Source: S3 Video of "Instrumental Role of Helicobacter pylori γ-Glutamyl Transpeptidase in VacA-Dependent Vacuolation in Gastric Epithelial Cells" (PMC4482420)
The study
The authors ask whether γ-glutamyl transpeptidase (GGT), an enzyme secreted by H. pylori, has any part in the formation of cytoplasmic vacuoles in host cells. They compare human gastric adenocarcinoma cells (AGS line) infected with wild-type bacteria, infected with a mutant lacking the ggt gene, or left uninfected.

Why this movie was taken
It is the uninfected control for two companion movies of infected cells. AGS cells were seeded in a 35 mm plastic-bottom dish, grown for 24 hours, then filmed without bacteria in a Nikon Biostation IMQ chamber at 37°C and 5% CO2. Single panel, phase contrast, greyscale, with no dye or fluorescent marker. Images were taken every 5 min for 24 hours; the yellow clock at top left runs from 00:00:00 to 24:00:00 (hours first). Scale bar 20 µm. Many frames in the file are repeats.

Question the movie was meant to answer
How do the appearance, the number and the cytoplasm of uninfected AGS cells change, if at all, over 24 hours in this chamber?

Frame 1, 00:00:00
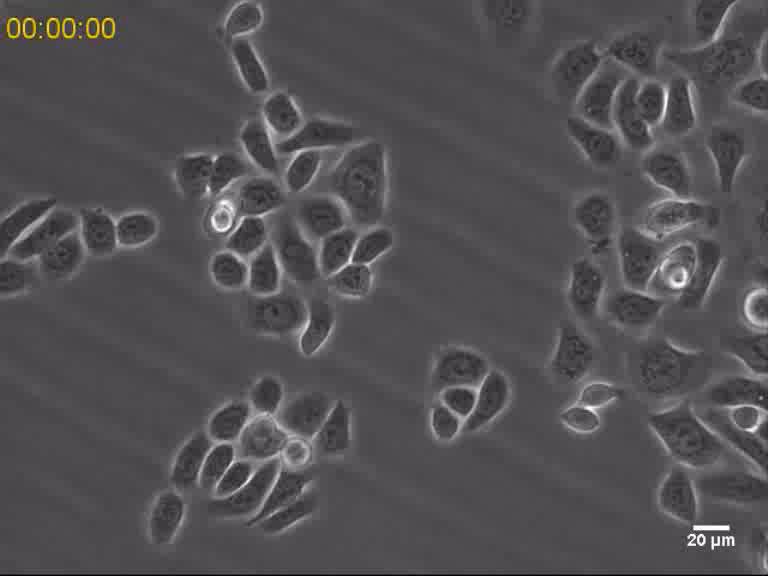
AGS cells are a gastric adenocarcinoma line that grows attached to the dish as loosely cohesive epithelial islands, spreading on actin-based adhesions and rounding up to divide. Their endosomes and lysosomes are acidified by proton pumps and normally stay too small to stand out in phase contrast. In infected cells, work elsewhere shows that the H. pylori toxin VacA forms anion channels that make late endosomes swell into vacuoles, helped by weak bases such as ammonia. GGT releases ammonia from glutamine, so it could plausibly contribute. This dish has neither, so it shows what the cells and the chamber do by themselves.

After a day in culture, the population is attached and subconfluent: some 70 to 80 cells sit in islands with bare plastic between them, leaving room to grow. Most are flattened, polygonal or spindle-shaped, with nucleoli visible in their nuclei and dark cytoplasm holding only fine granules, so widespread vacuolation is absent at the start. A few cells are rounded and refractile, either entering mitosis or detaching and dying; one still frame cannot separate these. In the right-hand group, one cell carries a large bright ring, perhaps a vacuole, an engulfed neighbour or a dying cell lying on top. Such isolated structures therefore occur without bacteria.

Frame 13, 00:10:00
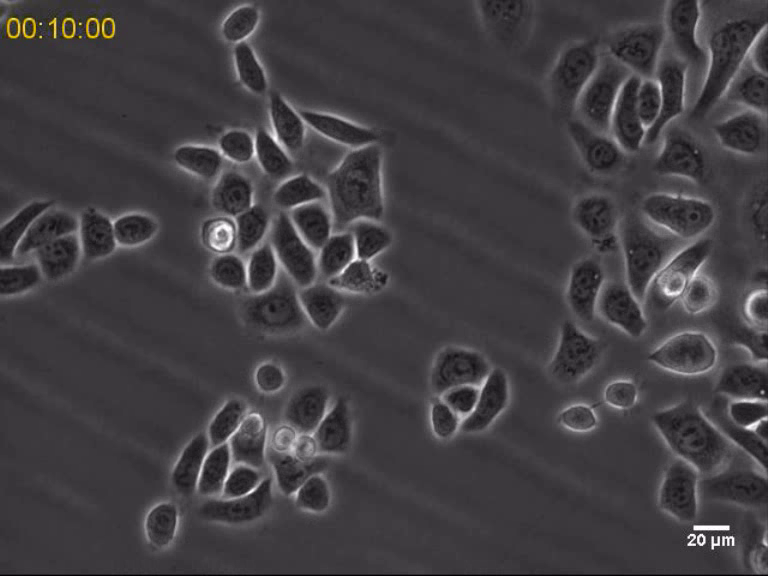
The cells are remodelling quickly while staying in their islands, so uninfected AGS cells are restless from the start. At the lower edge of the central island, a curved cell pulls in its tail and broadens against its neighbours, while two cells at the top stretch into spindles. Actin protrusion, contraction and adhesion turnover probably drive this, perhaps boosted by the recent move into the chamber.

A flat cell in the right-hand group draws in its margins and thickens, its edge brightening in phase; this could be retraction or early mitotic rounding. Below it, two small cells move apart but stay joined by a thin strand, either an intercellular bridge after an earlier division or a retraction fibre.

One cell on the central island's right edge becomes granular and extends a dark, knobbly margin, suggesting blebbing and perhaps early death, or ruffling. The bright rings shift, and two now lie where the lower island showed one, but most cytoplasm remains free of vacuoles. Sharper focus probably adds some of the edge contrast.

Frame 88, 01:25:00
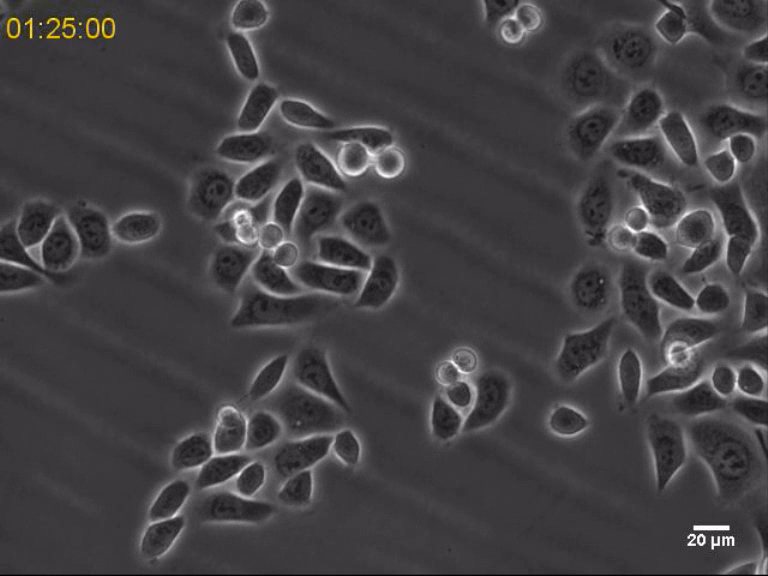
The population is proliferating: at least six cells round up and split in these 75 minutes, so most bright spheres here are mitotic cells or new daughters. The right-hand cell that was drawing in its margins was entering mitosis. It is spherical by 00:15 and furrowed by 00:35. One daughter flattens by 01:05, while her sister stays round and bright on top of her, so the two halves of one division can rebuild adhesion at very different speeds. The large flat cell at the central island's upper right rounds as early but stays spherical past 01:00 before dividing, perhaps because its spindle checkpoint took longer to satisfy. Cortical actomyosin tension probably drives the rounding and an actomyosin ring the cleavage.

The paired rings in the lower island were also daughters, since they darken and spread by 00:35. The knobbly cell did not visibly die, which favours ruffling. The refractile body at the central island's left, already round at the start, pinches into two bright lobes from about 00:50. They have not spread by 01:25, so this is either a slow division or a dying cell.

Interphase cells keep exchanging positions, and their cytoplasm stays free of widespread vacuoles through this burst of division.

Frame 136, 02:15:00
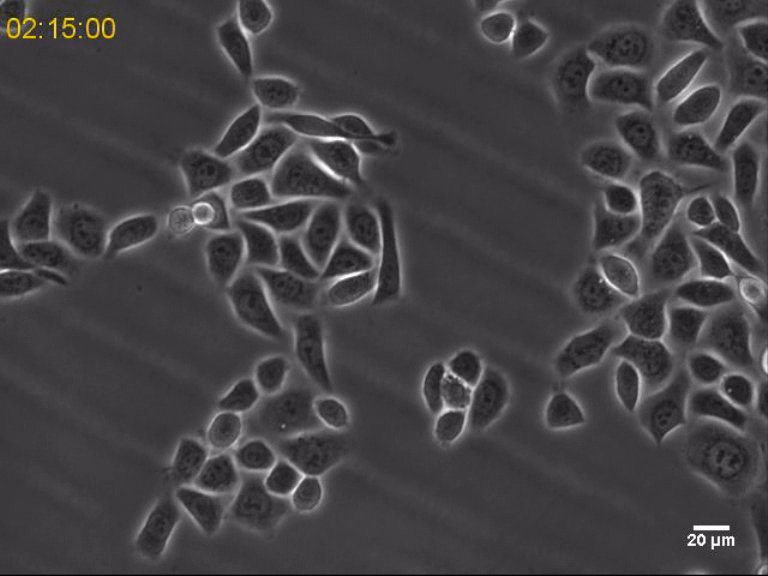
The population shifts from rounding to re-spreading: daughters rebuild adhesions and rejoin the epithelium. The bright pair at the central island's upper right flattens between about 01:40 and 02:15, and the small island's pair does so faster. Division continues, since a sphere in the right-hand group splits between 01:40 and 01:50. Another rounded cell there becomes lens-shaped by 02:15 without visibly dividing, so its state is uncertain.

The right-hand group's bright ring is not a vacuole: it is the late daughter of the cell that cleaved at 00:35. She stays round on her flat sister for about an hour and a half, slides towards the flat cell's edge, dims at 02:10 and is a dark, angular cell by 02:15. A ring that seems to sit inside a flat cell can therefore be a living cell that has not yet re-attached.

The two lobes left of the central island separate into two spheres by 01:40. One then dims and settles against the dish at 02:15 while the other stays bright, as expected of sisters that spread unevenly, although death is not yet excluded.

A spindle cell now nearly bridges the central and lower islands. One small-island cell turns granular, cause unclear, but widespread vacuolation remains absent.

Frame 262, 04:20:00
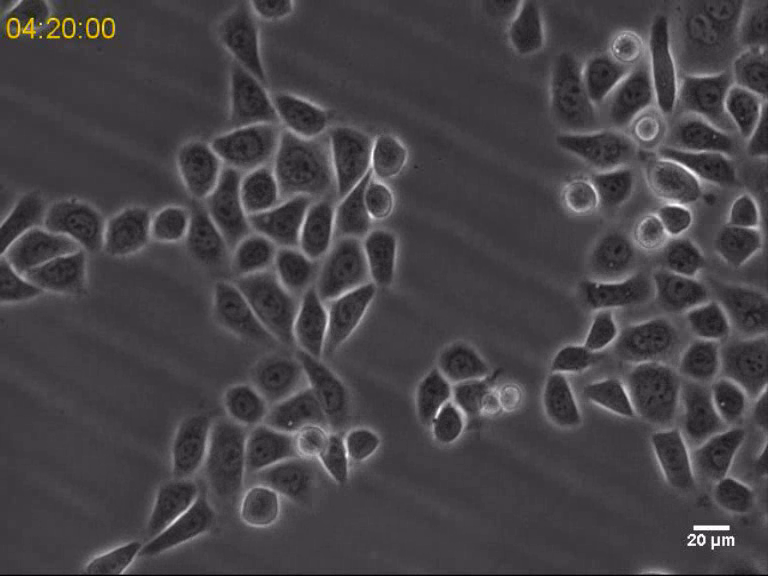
The population is cycling steadily, and one cell at the right-hand group's free edge shows the whole course of a division. It is flat at 02:35, spherical by 02:55, two daughters by 03:15, and flat daughters still touching by 04:20. Re-spreading takes longest, probably because focal adhesions must be rebuilt. Several other cells are rounded at 04:20, and a bright pair in the small island is probably newly divided, since its right-hand cell had rounded by 04:00. A compact refractile body in the right-hand group is one of two daughters seen at 02:35. Her sister is flat by 03:05, but she stays round on top, so she is either slow to re-attach or dying.

Both lobes left of the central island are flat cells by about 02:40, so they were daughters. The lens-shaped cell rounds again and then re-flattens by 03:05 without dividing: rounding here need not mean mitosis. A third change is new. A flat cell in the right-hand group turns pale with a beaded margin from 03:05, smooths by about 03:45, then beads again from 04:10, which suggests bouts of blebbing or ruffling. The small island's granularity also comes and goes.

Migrating cells now link the left chain, central island and lower island. Cytoplasm still shows no widespread vacuolation.

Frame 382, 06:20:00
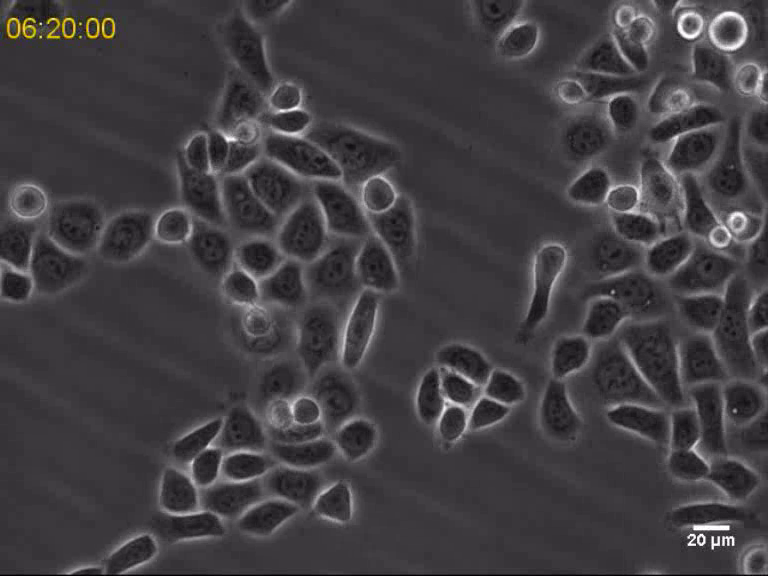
The population keeps proliferating, and division is now filling the islands. The lower island is busiest: two spheres split by 04:40, another by 05:40 and one more by 06:20, leaving a tighter patch of mostly smaller cells. The small island's bright pair has flattened by 05:00, so they were indeed daughters and the island now holds six cells. At the upper right, a very large flat cell, apparently with more than one nucleus, draws in at 05:50 and is a bright sphere by 06:00, probably a polyploid cell entering mitosis.

Cohesion remains loose: one right-hand cell moves off the free edge and sits alone by 06:20, dragging a narrow end, probably an unreleased adhesion.

The compact refractile daughter there still sits on a flat cell nearly four hours after her division. She brightens by 04:40 and dims and roughens at 06:20; slow re-attachment, death and uptake by the cell beneath all remain possible. Below her, the flat cell with the intermittently beaded margin is pale, grainy and ragged again from about 04:50. Its outline changes between successive images and it stays attached, so blebbing or ruffling fits better than a dead husk. Such isolated changes occur without bacteria; widespread vacuolation does not.

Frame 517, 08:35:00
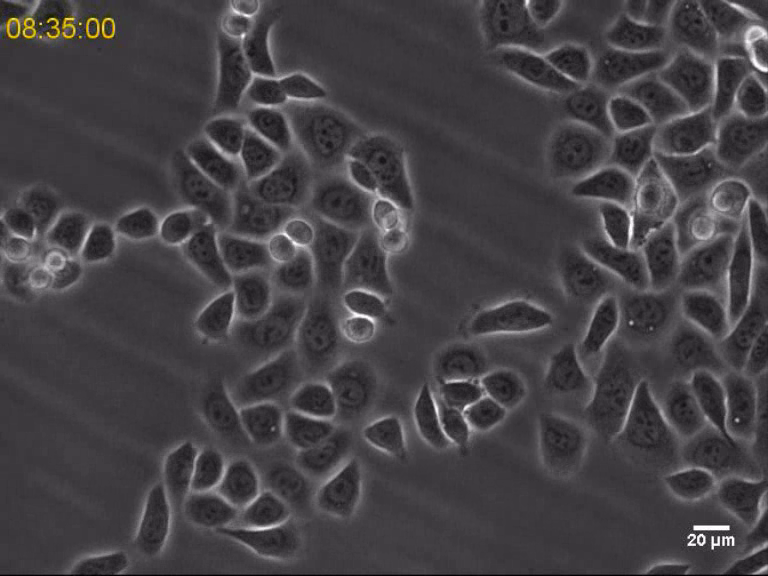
The population keeps dividing, sometimes almost together: neighbouring cells in the left chain round by 07:25 and are paired daughters by 07:50. Recent shared ancestry may put their cycles in step, though chance could too. The spindle cell at the central island's lower right shows how quickly an attached cell can commit: it is elongated at 06:45, spherical by 07:00 and split by 07:20, with one daughter flattening sooner than its sister. Another sphere within the island divides by 08:30.

The very large sphere at the upper right does not divide cleanly: it breaks into about three unequal lobes at 06:30, and two refractile bodies remain there past 08:00. A multipolar spindle in a polyploid cell would explain this, although a dying cell can also fragment.

The cell that left the right-hand group touches it again around 07:05, then migrates off toward the small island, so contacts are readily reversible.

The compact refractile body proves to be alive. She rides on a flat cell until 08:25 and is a small, dark, angular cell beside it at 08:30, about six hours after her division, so prolonged rounding is neither death nor a vacuole. Nearer the ragged cell, two daughters of a later division still form bright rings on flat neighbours. The ragged cell keeps reshaping its knobbly margin. Widespread vacuolation remains absent.

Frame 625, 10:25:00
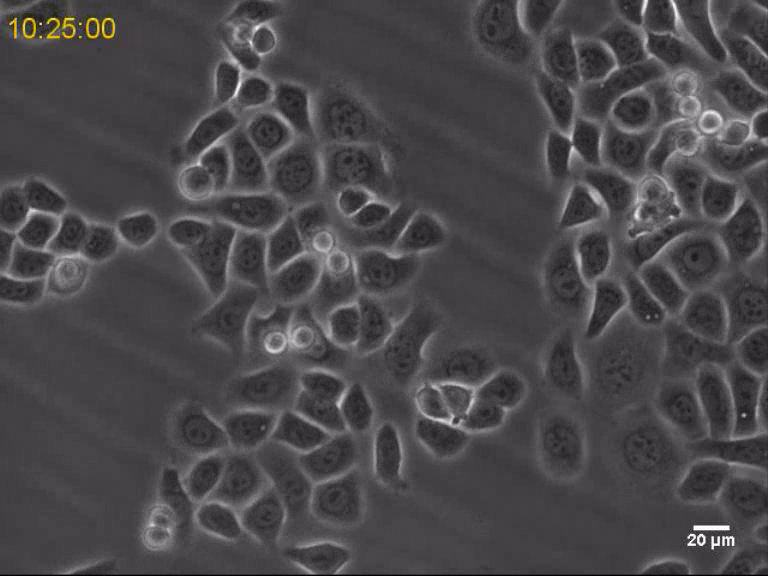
The population keeps doubling up, and one division can be followed by a natural marker. A flat cell in the right-hand group carrying two refractile granules is spherical by 09:30 and split by 09:45; by 10:25 its daughters have spread, and both granules appear to lie in one of them, so such inclusions, perhaps lipid or lysosomal, can be shared unequally. A broad cell at that group's free edge goes from flat at 09:30 to sphere by 09:45 and paired daughters by 10:05, which flatten while still touching. The central island adds several pairs.

The lone migrant stretches a long tail, releases it by 10:05 and spreads against the central island, so cells move between islands.

The ragged cell contracts into a lobed, refractile body, but its outline still changes from image to image, so its cortex is active; stress or damage is possible without being shown. In the left chain, one daughter of a division at about 08:05 has stayed round on a flat cell since 09:00 while her sister has spread, so she is late to re-attach, dying or being taken up. Bright spheres clustering nearer the upper right are unresolved. Widespread vacuolation remains absent.

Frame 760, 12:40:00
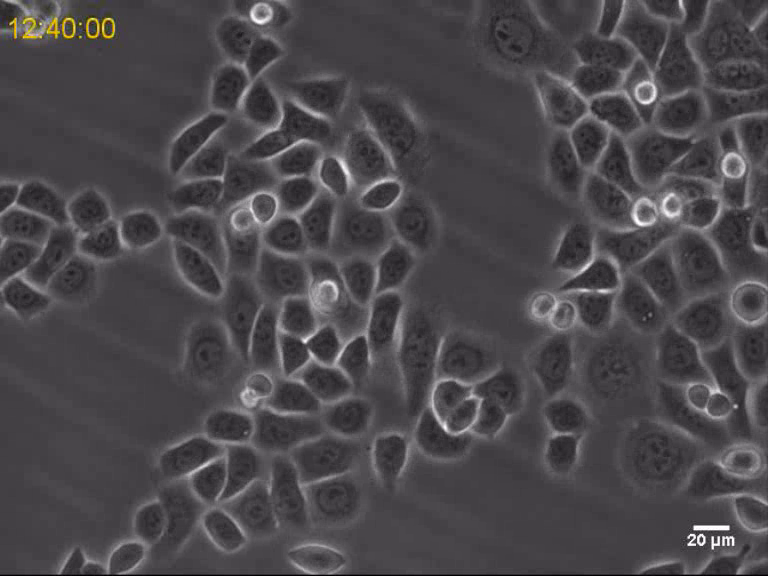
The most telling change is that the ragged cell in the right-hand group divides. It is still lobed and knobbly at 11:45, forms a smooth, bright sphere at 11:50, furrows at 12:25 and is two separate spheres by 12:30. Its restless surface was therefore compatible with a working cell cycle; the daughters must still spread to prove viability. A small-island cell is also ragged through 12:15 but smoother by 12:40, so this surface activity, perhaps blebbing or ruffling, can be reversible.

The left chain's ring resolves too: it dims at 10:25, and by 10:35 a small dark cell lies beside the flat one that carried it. She was the late daughter of the division at about 08:05, two and a half hours slower to spread than her sister. An isolated cell near the large flat cells is far quicker: it rounds by 11:55, splits by 12:15 and has spread daughters by 12:40.

Small, bright bodies in the upper right persist without spreading; given the left-chain ring, they may be late daughters as easily as dying cells. Divisions crowd the central island, while widespread vacuolation remains absent.

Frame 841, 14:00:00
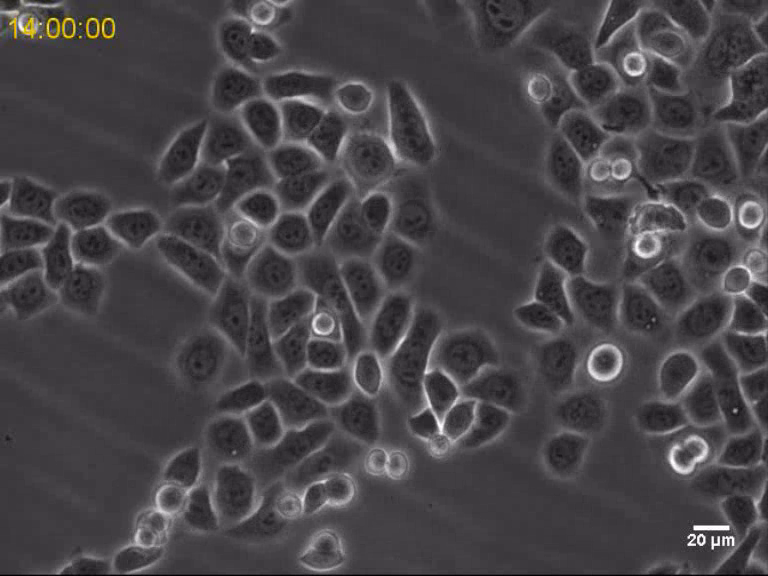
Even the largest, flattest cells are still cycling: the two broad cells with many nucleoli beside the right-hand group both enter mitosis. The lower one draws in its margins around 13:25, is spherical by 13:30 and is furrowed into at least two lobes by 14:00. Its neighbour goes from flat at 13:30 to angular at 13:45 and spherical by 13:50. They are probably polyploid, so uneven or multipolar division is possible.

Neighbours are not required: an isolated spindle cell beside the lower island rounds by 13:45 and splits by 14:00.

Sphere pairs within the right-hand group and at its free edge flatten by about 13:05 and 13:20, confirming viable daughters. The ragged cell's two daughters behave differently. They turn granular by 12:50, overlap, and grow a dark, knobbly skirt by 13:15; by 14:00 a bright sphere and a skirted cell lie side by side. Cytokinesis therefore probably held, and the daughters resume their mother's surface activity within half an hour, as if it were inherited.

Two bright rings persist on flat cells in the central island. Each began as one of a dividing pair, at about 10:25 and 12:10, so they are probably late daughters rather than vacuoles. Widespread vacuolation remains absent.

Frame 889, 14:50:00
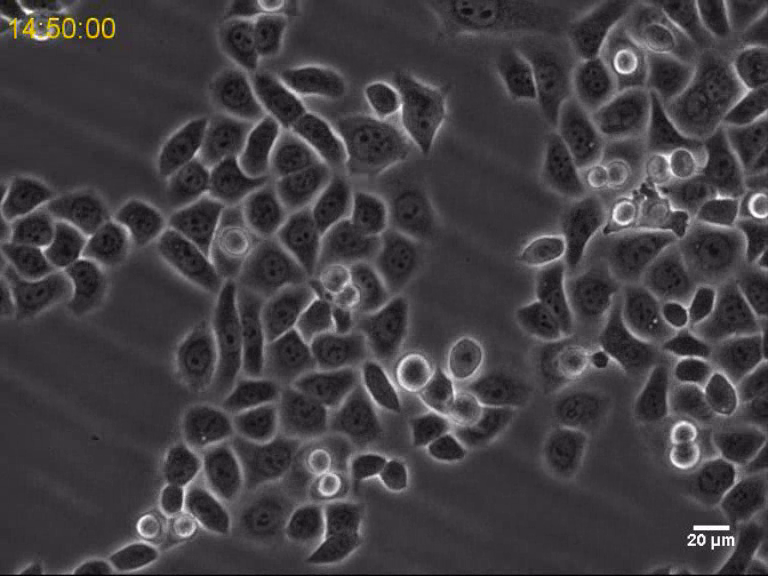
The two very large cells now show what polyploid mitosis can cost. The upper one leaves its single-sphere stage as three lobes by 14:10, and by 14:25 these are clearly unequal. The largest spreads into a polygonal cell by 14:40, another stays pale and rounded, and the third is only a small dark body. A multipolar spindle, probably from extra centrosomes, would explain this, with the smallest piece perhaps lacking a full chromosome set; in cultured tetraploid cells, poor clustering of extra centrosomes does produce multipolar mitoses [PMC3208627]. The lower cell also shows about three lobes at 14:10 but two spheres from 14:30; one lobe may have fused back or be hidden.

Ordinary division is faster and cleaner. Two neighbours in the right-hand group round about five minutes apart and split by 14:25 and 14:30; all four daughters are flattening by 14:40. The isolated spindle's daughters also spread, confirming their viability.

Of the ragged cell's daughters, one flattens with a knobbly skirt that keeps extending and reshaping, while the other stays round against it. This favours active ruffling or blebbing over inert debris.

In the central island, the ring left from about 10:25 becomes a dark, spread cell by 14:45, beside a cell that rounds by 14:35 and splits by 14:50. Widespread vacuolation remains absent.

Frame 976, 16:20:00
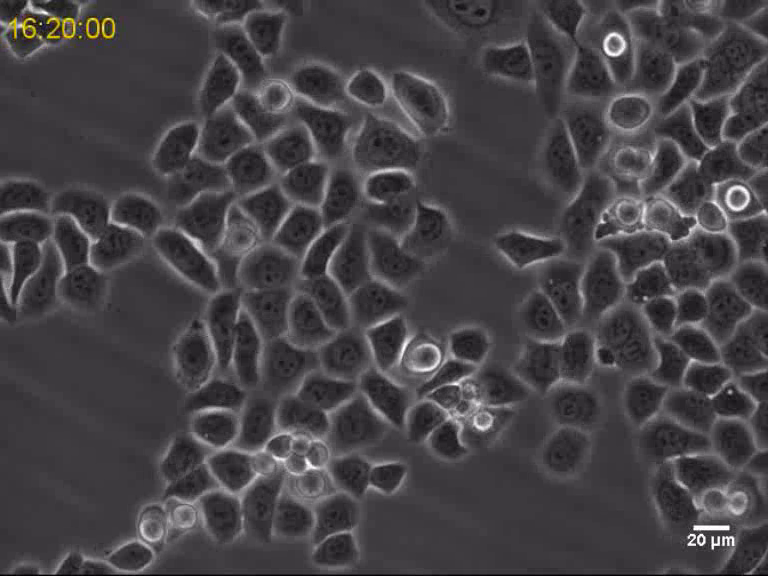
Division is still adding cells, but one cleavage at the central island's right edge is abnormal. The large sphere becomes about three unequal lobes at 15:20 and stays lobed past 15:45, which suggests a multipolar or badly positioned furrow. By 16:15 one smooth, bright sphere remains, with a thin flattened rim emerging around it. Either the lobes have partly merged, or a daughter has spread underneath while another stays round on top; the widening rim favours the second. Close by, an oval cell splits by 15:05 and its daughters have flattened by about 15:35.

A pair in the middle of the central island, newly divided at 14:50, darkens and spreads by about 15:20. In the lower island, a cell draws in around a persistent ring at 16:00 and both join a cluster of small spheres. The ring could be an engulfed cell or a daughter lying on her sister.

The polyploid cell's pale lobe flattens by 15:45, suggesting viability, while its small dark fragment persists. The ragged daughters' skirts keep reshaping. Widespread vacuolation remains absent.

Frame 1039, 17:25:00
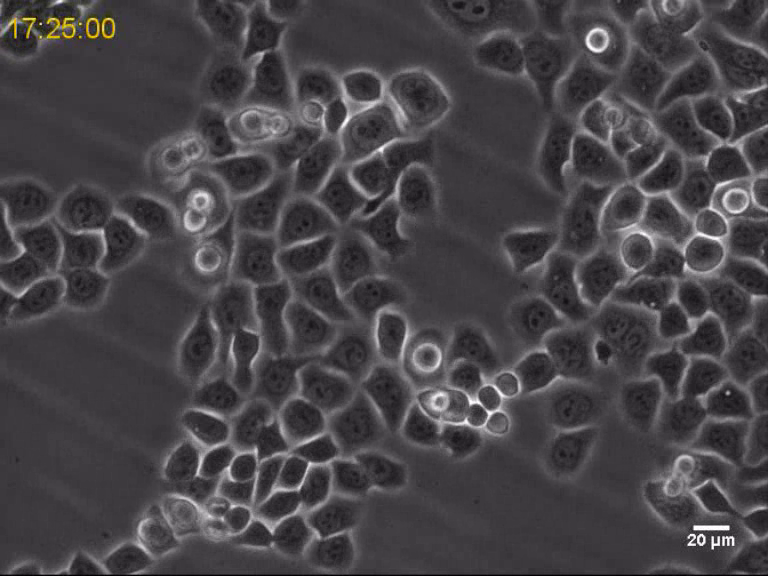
The island's left margin is now dividing in sequence, so mitosis is not confined to its crowded interior. One edge cell goes from flat at 16:20 to a sphere at 16:30 and a pair at 16:40. Its elongated neighbour rounds by 16:55 and is probably the pair seen at 17:15, while the adjacent ring, a daughter left from about 12:10, stays round on its flat cell. Daughters re-spread unevenly: near the top, a pair present by 17:15 already has one sister darkening by 17:25, whereas a pair split by 16:30 remains bright.

The lower island's unresolved spheres give way to tightly packed small cells, favouring daughters over debris. Beside the central island, two neighbours round by 17:00 and leave four small spheres. The sphere left by the abnormal cleavage now sits inside the outline of a clearly flattened cell, as a late daughter lying on her sister would, though uptake or death remains possible.

The ragged pair loses its skirt between 17:15 and 17:20 and becomes two adjoining, smooth-edged cells, without either one leaving. Both daughters are therefore viable, and the ruffling or blebbing can switch off within minutes. Some rings persist, but widespread vacuolation remains absent.

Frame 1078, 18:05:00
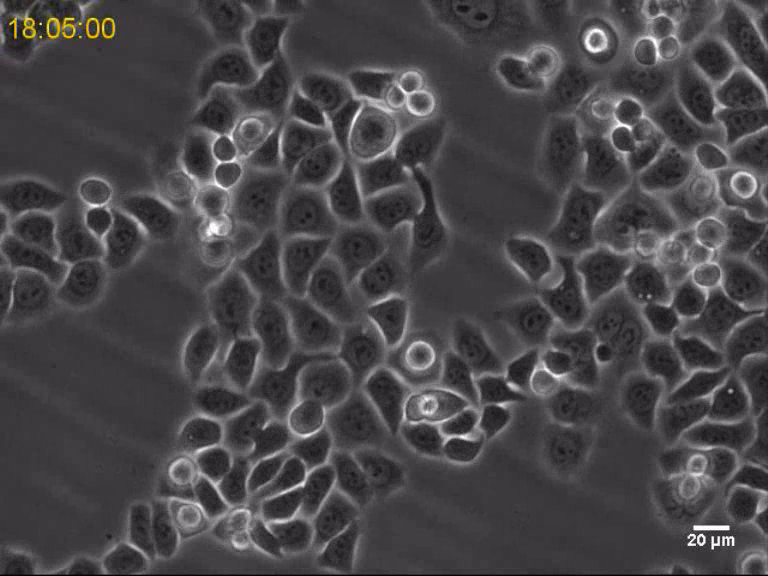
Mitosis is still adding cells, and one large cell at the central island's upper right divides three ways. It is flat at 17:35, spherical by 17:45 and three bright lobes from 18:00. A multipolar spindle, probably from extra centrosomes, would explain this; transient blebbing is less likely but possible. Its large neighbour has drawn in and thickened its margins since about 17:40, perhaps approaching mitosis.

Ordinary division is quick: an island left-margin cell goes from flat at 17:35 to spherical at 17:45 and paired at 17:55, with its daughters already darkening by 18:05. A left-chain cell rounds around 17:35 and is also paired by 17:55. The four small spheres beside the central island start flattening by 17:35 and become polygonal cells, confirming viable daughters.

A bright pair on the left margin collapses into an irregular, refractile mass just as the flat cell carrying it rounds up at about 18:00. Death is possible, but so are late daughters losing the surface they lay on. The sphere left by the abnormal cleavage is still round on its flat partner, nearly three hours on. Isolated rings persist, but widespread vacuolation remains absent.

